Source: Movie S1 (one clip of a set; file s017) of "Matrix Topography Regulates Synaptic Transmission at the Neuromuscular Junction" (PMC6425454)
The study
The authors grow mouse myoblasts (primary or the C2C12 line) into myotubes on Matrigel-coated poly(urethane acrylate) substrates, either flat or with grooves 200 or 1600 nm wide. Mouse cortical neural stem cells, expanded as neurospheres, are then plated on the myotube layer and co-cultured for 7 days. Controls have myotubes only.

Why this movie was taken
It belongs to the functional tests, in which live cultures are filmed while glutamate (an excitatory neurotransmitter) or curare (an acetylcholine receptor blocker) is applied. The file has no descriptive caption, so the myoblast type, groove width, drug, time of addition and presence of neural cells are unsure. Single panel, unstained, inverted microscope with a colour camera; no fluorescent markers. Recording is stated as 30 frames per second; a small clock at top right appears to run from 0 to about 1 min 3 s. Many consecutive frames are duplicates. No scale bar.

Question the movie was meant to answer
Is there contractile movement in the culture, where, and does it change during the recording?

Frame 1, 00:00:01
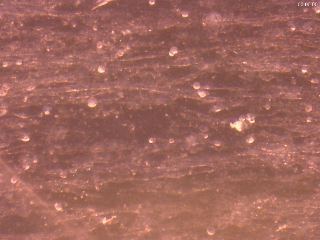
The culture is a sheet of skeletal myotubes, long multinucleated fibres made by myoblast fusion, lying nearly parallel across the field. This shared axis fits contact guidance by a grooved substrate, though the groove width cannot be read here. Round, refractile cells sit singly or in small groups on the sheet, with one bright, irregular clump among them. They are probably loosely attached or dying cells; some could be unfused myoblasts or neural cells, but without markers this frame cannot show whether neurons are present.

In a working neuromuscular junction, a motor axon releases acetylcholine, which opens nicotinic receptors and depolarises the muscle membrane. The sarcoplasmic reticulum then releases calcium, and myosin pulls on actin to shorten the fibre. Glutamate should mainly act upstream, by exciting neurons, whereas curare blocks the muscle's receptors. A glutamate-evoked twitch that curare abolishes would therefore point to synaptic drive, whereas cultured myotubes can also twitch spontaneously without nerves.

For now, the myotube layer looks largely continuous and ordered, with no obvious broad detachment or retraction. One still cannot separate rest from contraction, so this is the positional baseline: shortening should tug fibre edges and attached round cells mostly along the fibre axis, locally and repeatedly, unlike drift of the whole field.

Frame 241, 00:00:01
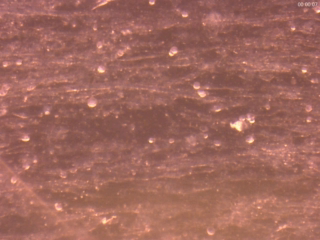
One long fibre bundle is contracting while the rest of the myotube sheet stays still. It twitches at about 2 s on the on-screen clock, holds a weaker, longer shortening from about 4 to 5 s, and is at rest again by 7 s. Each time its two arms slide along the fibre axis toward a point partway along the bundle and then return, with the arm farther from the bright clump moving most. Opposite, reversible movement is what myosin pulling on actin produces once calcium rises; drift of the field would carry both arms the same way. The excursion is tiny, about a twentieth of a round cell's width, and is easily missed by eye.

The recording renews its picture only about three times a second, and the first twitch fills a single picture, so it rose and relaxed within about 0.7 s. The longer event is probably several twitches partly fused. Excitation–contraction coupling therefore works in this bundle, but its trigger is unknown: mouse primary myotubes can contract without nerves [PMC6190753].

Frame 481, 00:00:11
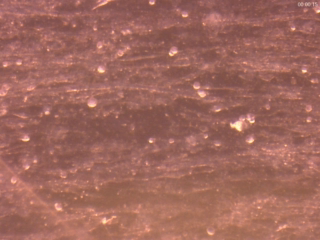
The same long bundle keeps twitching from 7 to 15 s on the on-screen clock, at about 8, 10.5, 11, 13 and 15 s, while the fibres away from it stay still. At each twitch its two arms draw toward each other along the fibre axis and then return to the same resting position. Complete relaxation after each pull means calcium is being cleared between events, so no contracture builds up.

The rhythm is irregular: two twitches come about 0.7 s apart and others stand alone for two seconds or more. The event near 8 s is weaker and lasts over two pictures, so it may be a partly fused pair. A pacemaker within the myotube, random opening of its own acetylcholine receptors or a sparsely firing neuron could each give such a pattern; the movement alone does not separate them.

Only one bundle is active, so the sheet is not electrically coupled as one unit. No change in light or disturbance of the round cells marks a drug addition.

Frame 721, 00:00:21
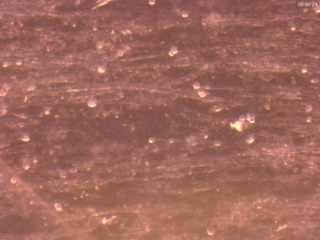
The active bundle twitches less often from 15 to 24 s on the on-screen clock. It rests for about three seconds after 15 s, pulls once near 19 s, makes a small, slowly relaxing twitch near 21.5 s followed by a full one near 22.5 s, and is shortened again as the clock reaches 24 s. The fibres away from it remain still, and the bundle keeps returning to the same resting length.

The small twitch and the full one differ in height by about a third. The camera may have caught the smaller one off its peak, since the picture is renewed only about three times a second; alternatively, fewer sarcomeres were recruited. The pauses are long enough to show that this is intermittent firing rather than steady beating.

The round cells and the bright clump do not roll or wander, so the medium near them looks undisturbed, and nothing marks a drug addition. The twitching so far is therefore best treated as the culture's ongoing activity, whether nerve-driven or spontaneous.

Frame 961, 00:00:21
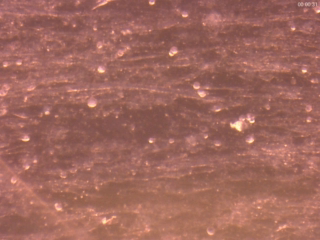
The bundle is in a burst as this stretch begins. From 24 to just past 26 s on the on-screen clock its arms pull together repeatedly with only partial relaxation between some pulls, which suggests twitches following one another before calcium is fully cleared. It then rests completely for about four seconds, gives a weaker shortening near 30.5 s and is caught mid-contraction at the last moment, with the clock at 31 s.

Bursts separated by silence are typical of an excitable cell that fires in groups. In a functional rat-motor-neuron and human-muscle co-culture, myotubes contracted spontaneously, glutamate increased the contractions and tubocurarine stopped them [PMC7599749]; here no drug time is known, so bursting alone cannot be credited to a synapse.

The fibres around the bundle are tugged only weakly, and the pull fades within one or two round-cell widths to either side. The active unit is thus one myotube or a tight bundle, not the sheet.

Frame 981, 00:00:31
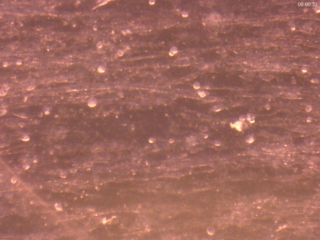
The bundle relaxes as the on-screen clock passes from 31 to 32 s. It starts this step shortened; in the next new picture, about a third of a second later, roughly a fifth of the shortening remains, and by the end its arms are back at rest. Its fibre edges and the paired round cells touching it therefore settle outward by a minute amount along the fibre axis.

Relaxation on this time scale fits calcium being pumped back into the sarcoplasmic reticulum and cross-bridges detaching. The true speed cannot be measured, because the picture changes only about three times a second and consecutive frames in between repeat it. A whole fast twitch could begin and end between two pictures, so counts of twitches in this recording are minimum counts. The other fibres show no movement of their own.

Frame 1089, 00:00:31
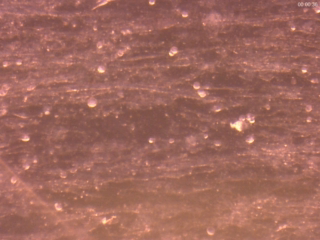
The previously active bundle is silent from about 32 to 36 s on the on-screen clock. Its two arms, the paired round cells touching it and the bright clump hold their resting positions in every new picture. This is a pause in a fibre shown to be able to contract, not evidence of muscle that cannot shorten.

Such a pause could follow from lost input, from a membrane that has not yet drifted back to threshold, or from a refractory period after the burst; nothing here separates these. The fibre returned to its usual resting length before the silence began, so it is relaxed rather than held in contracture. Twitches shorter than the third of a second between pictures might be missed, but earlier pulls usually showed in one picture or more, so a train of them should have been seen.

No light change or stirring of the round cells accompanies the pause, so it cannot be read as curare arriving.

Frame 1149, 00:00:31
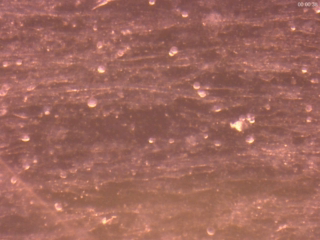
The silence ends: after resting from about 32 s, the same bundle twitches once as the on-screen clock reaches 37 to 38 s, and is relaxed again by the last moment. The two arms pull toward each other as before, by a similar amount, so the pause has not weakened the contractile machinery. The clump and the round cells next to it are away from the moving part and stay still.

The light over the sheet begins to fall very slightly only at the last moment, after this twitch. The twitch therefore did not need that change as a trigger, at least as far as three pictures a second can show. A pause of more than five seconds followed by a single twitch fits the irregular firing seen before. No drug response can be read from it, and whether the fibre is driven by a neuron or by its own membrane remains open.

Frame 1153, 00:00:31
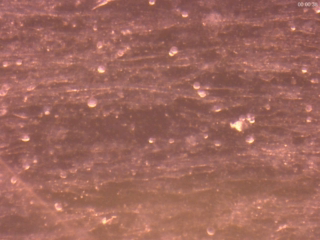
The bundle is at rest, with its arms apart and the on-screen clock still at 38 s. The later moment repeats the same picture as the earlier one, so no biological change can be seen between them. The clump, its round cells and the fibre edges below are unchanged for the same reason.

This shows only that the last twitch had relaxed fully. It says nothing new about its trigger, about drug addition or about the fibres that have not moved.

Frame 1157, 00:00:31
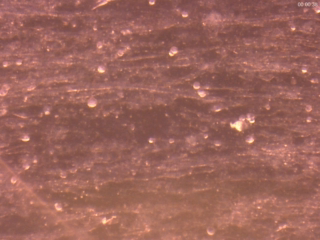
The bundle twitches again, about 0.7 s after its previous pull, with the on-screen clock still at 38 s. Its arms are drawn together along the fibre axis, while the bright clump, the round cells next to it and the fibres below them stay in place. Two pulls this close resemble the pairs seen earlier, so the fibre has probably started another burst.

At the same time the whole field is dimming by a few per cent, most over the fibres beyond the clump. A uniform loss of light cannot make two arms of one bundle move in opposite directions, so the contraction is real and separate. Something may be entering the light path, perhaps a hand or pipette. This burst began just before the dimming, so the dimming is not needed to explain it.

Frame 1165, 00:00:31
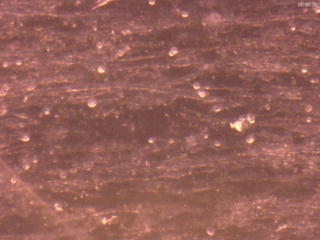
The bundle relaxes within this third of a second: about a fifth of its shortening remains, with the on-screen clock at 38 s. The granules and round cells on the quiet fibres below do not move, so the activity is still confined to one myotube or tight bundle.

The light falls further, by about 5 per cent over the fibres beyond the clump, and sharpens the contrast of the fibre edges. This fits shading from above the dish better than a change in the muscle. No loose cell is stirred, so if someone is approaching with a pipette, nothing shows that fluid has reached the sheet. The relaxation is therefore part of the ongoing burst and not a sign of receptor block.

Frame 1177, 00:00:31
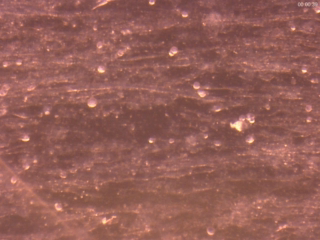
The bundle pulls a third time as the on-screen clock passes from 38 to 39 s, again about 0.7 s after the twitch before it. It is now firing a train, with near-complete relaxation between pulls, so calcium is released and cleared each time rather than building toward tetanus. The large round cell beside the bundle barely moves, and the fibres below it do not move, so the pull is taken up within the bundle and its nearest neighbours.

The field is still shaded and slightly darker than before. The blurred band crossing the fibres obliquely, probably a mark on the dish or substrate, stays in register with the sheet, so the dish itself has not been knocked.

The train could reflect repeated input from a neuron or an intrinsic burst; similar close pairs came before the shading, so it does not by itself indicate a drug effect.

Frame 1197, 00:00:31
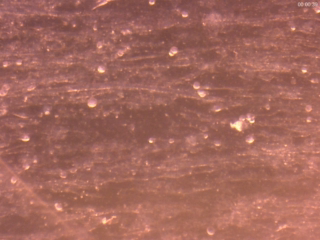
The bundle half relaxes and then pulls a fourth time, close to 40 s on the on-screen clock, with the largest shortening so far by a small margin. This twitch continues the same train at the same spacing, so nothing yet marks it as a response to something new.

The surroundings, however, are disturbed at this moment. The shaded field suddenly brightens, most over the fibres beyond the bright clump, and a small loose granule on the sheet near the clump side of the field is flung about one round cell's width, leaving a smeared trace. The attached round cells and the sheet as a whole stay put. A light flash and a jolt to a loose particle together fit liquid being added or a pipette touching the medium, and make this the best candidate for drug delivery, although that is still an inference. Any drug would still have to mix down to the cells, so the following seconds matter most.

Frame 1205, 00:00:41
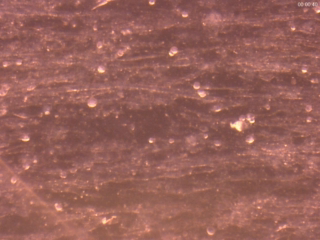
The bundle relaxes almost completely as the on-screen clock passes from 39 to 40 s, ending its fourth pull in a row. The speed is the same as for earlier twitches, so the disturbance has not visibly altered calcium removal or cross-bridge detachment.

The flash is gone and the field is back to its shaded state, darker than before 38 s. The small loose granule has swung back to within about half a round cell's width of where it lay, as a particle in moving medium would. The attached round cells and the clump do not shift. This supports brief fluid motion at the sheet, probably from liquid being added or the medium's surface being disturbed, without showing what was added. It is too early to call a drug effect: diffusion alone takes minutes over millimetres, whereas flow can carry a drug to the cells within seconds.

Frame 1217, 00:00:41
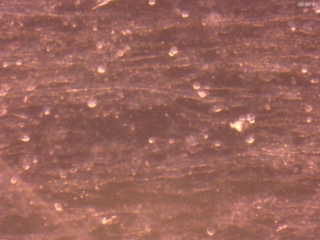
The bundle rests in this step, with the on-screen clock at 40 s and its arms back at their usual separation. The two moments are about 0.4 s apart and hold two different pictures. The preceding pulls came every 0.7 s, so this stretch is too short to say that the train has stopped.

The light begins to recover, and the loose granule creeps farther along the sheet while the attached cells do not move. Fluid near the sheet is therefore probably still settling. The fibre's rest cannot be put down to curare on this evidence, because similar rests occurred before the disturbance.

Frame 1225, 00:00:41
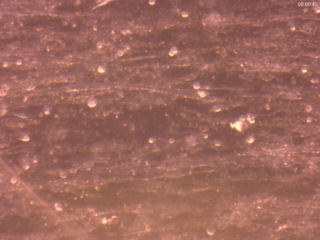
The bundle remains at rest with the on-screen clock at 40 s. Nearly a second has passed since its last pull, longer than the spacing within the train, so the train has paused. A pause of this length is well within what the fibre showed earlier and needs no drug to explain it.

The light over the fibres beyond the clump rises back toward its earlier level, and the loose granule moves a little farther before slowing. What looks like a veil returning over those fibres is their usual appearance, so nothing is left over the sheet. If glutamate had been added, neurons would have to fire and release acetylcholine before the muscle responded; those steps take milliseconds once the drug arrives, so mixing would probably set the delay.

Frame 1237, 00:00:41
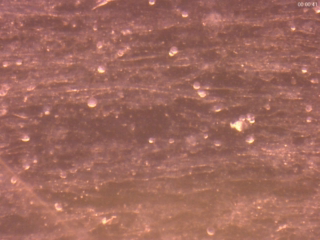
The bundle stays relaxed as the on-screen clock passes from 40 to 41 s, a little over a second after its last twitch. Its arms hold their resting separation, and no other fibre has taken over the activity.

The light is now nearly back to where it stood before 38 s, and the loose granule has almost come to rest beside its old site. Shading, flash and recovery together lasted about three seconds, as expected if a hand or pipette came and went. The fibre is neither held in contracture nor visibly lengthened, so the disturbance did not change its resting tension enough to see. Rest at this stage fits an ordinary pause, a drug not yet mixed in or early block, and these moments cannot choose among them.

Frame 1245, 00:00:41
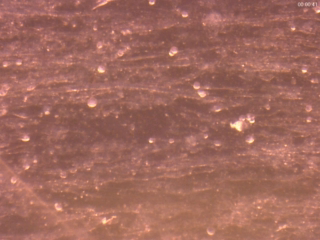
The bundle is still at rest with the on-screen clock at 41 s, about 1.6 s after its last pull. The light over the sheet has returned to its level before 38 s; the dull look of the fibres farthest from the clump is how they appeared from the start. The illumination is therefore again comparable with the earlier part of the recording.

The fibre's earlier pauses lasted up to five seconds, so this one does not yet suggest block. The loose granule is almost still, which suggests that the medium near the sheet has settled. If something was added, this is the point from which to ask whether the bundle twitches more, less or not at all.

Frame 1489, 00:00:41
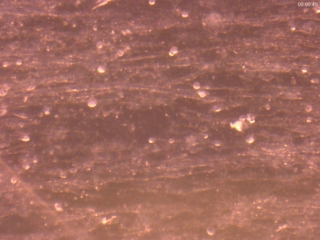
The bundle starts twitching again and goes on through most of this stretch, from 41 to 49 s on the on-screen clock. It pulls at about 42.5 and 43 s, holds a weaker shortening just after 44 s, and pulls once more near 47 and 49 s. The height matches earlier twitches and the arms return to rest each time. The fibres away from it stay still.

If the disturbance near 40 s delivered an effective dose of curare, and if nicotinic receptors drive this fibre, the twitching should have stopped: tubocurarine halted co-cultured myotubes immediately in another system [PMC7599749]. Its return therefore argues against rapid, complete block, although incomplete mixing or a fibre that fires without receptors would also allow it. Nor does it show a clear glutamate response, because five shortenings in eight seconds, paired and irregular, is no more than the fibre managed from 7 to 15 s.

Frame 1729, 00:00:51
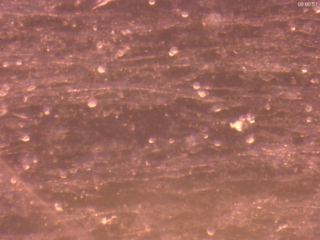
The bundle fires two groups of twitches from 49 to 57 s on the on-screen clock: four pulls between about 50 and 53 s, a rest of roughly three seconds, then three more from about 56 to 57.6 s, the last still shortened at the final moment. Pulls within a group are again about 0.7 to 1 s apart. The heights are unchanged, so the fibre shows no fatigue and no gradual block.

This is somewhat denser than most earlier stretches, which would suit glutamate exciting a neuron that contacts this fibre. It would equally suit the fibre's own habit of bursting, since a similar burst occurred at 24 to 26 s before any disturbance.

The plated cells come from cortex, where most neurons release glutamate or GABA rather than acetylcholine. Cholinergic drive to this one bundle is therefore possible but not to be assumed, and activity confined to a single bundle could reflect either one innervated unit or one unusually mature myotube.

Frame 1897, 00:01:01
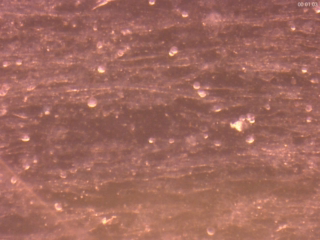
The bundle keeps contracting almost to the end. It relaxes from the previous pull, twitches twice near 59 and 60 s on the on-screen clock, makes a longer, weaker shortening from about 61 to 61.6 s, and is at rest when the recording stops at 63 s. The fibres away from it remain still throughout.

Over the whole recording this single bundle shortened in at least 34 separate episodes. About 16 fell in the 38 s before the light changed and 15 in the last 22 s, a rise too small to distinguish from its irregular bursting. The twitching plainly survived the disturbance near 40 s, so no complete block took hold within the next 20 s.

The culture therefore holds one contractile unit in an otherwise quiet, aligned sheet. Whether a nerve drives it remains open, because mouse primary myotubes also contract without innervation [PMC6190753]; abolition by curare, or a repeatable rise with glutamate, would be the test.

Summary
The culture is a sheet of nearly parallel myotubes carrying scattered round cells and a bright clump. One long bundle, running beside the large round cell and the paired round cells, contracts repeatedly; the rest of the sheet shows no movement of its own. At each twitch the bundle's two arms slide toward each other along the fibre axis and then return, by only about a twentieth of a round cell's width. Calcium release and myosin pulling on actin, known from other work, explain such opposite, reversible movement, whereas drift would carry both arms the same way.

The bundle shortened in at least 34 episodes over 63 s, singly, in pairs and in trains about 0.7 s apart, with pauses of up to five seconds. It relaxed fully after each group, so no contracture developed.

From 38 to 41 s the field was shaded, with a flash near 40 s that coincided with a small loose granule being flung about one cell's width. The light then returned to its earlier level. Liquid was probably added, but what it contained is unknown. The bundle was already in a train before the shading, paused for about two seconds after the flash, and then resumed.

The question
There is contractile movement, confined to one bundle, and it continues throughout. About 16 episodes fell in the first 38 s and 15 in the last 22 s; the bundle was shortened in 21 and 27 per cent of the pictures. This difference is too small, in so irregular a fibre, to count as a change. The continued twitching argues against a complete receptor block within 20 s of the disturbance, if curare was given and reached a receptor-driven fibre; tubocurarine stopped co-cultured myotubes at once elsewhere [PMC7599749]. It gives only weak support for glutamate excitation. The picture is renewed about three times a second, so brief twitches may be missed and true rates or durations cannot be measured. Very small movements in other fibres are also not excluded.

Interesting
1. The arms converge on a zone partway along the bundle, and the movement fades toward both ends. The middle segment therefore probably shortens while the flanks, held by the substrate, are stretched. I am confident of the pattern but not of its cause, which could be more mature sarcomeres or a local synapse. Staining for sarcomeric α-actinin, acetylcholine receptors and βIII-tubulin on the same bundle would test this.

2. The twitching could be nerve-driven or intrinsic. Mouse primary myotubes contract without innervation [PMC6190753], and the plated cells are cortical, where cholinergic neurons are a minority. Faster filming with calcium imaging, a vehicle control, and then glutamate and curare in sequence, alongside a myotube-only culture, would distinguish them.

3. Four other clips from this study also dim for a few seconds roughly midway through, between about 28 and 38 s. This makes a routine handling step, such as drug addition, the likeliest cause of the shading here. Confidence is moderate; a logged addition time would settle it.

4. Most myotubes share one axis, but a few thin processes run obliquely across them, including one near the centre. They could be neurites, unfused cells or myotube branches. Staining for βIII-tubulin and myosin heavy chain would separate them.

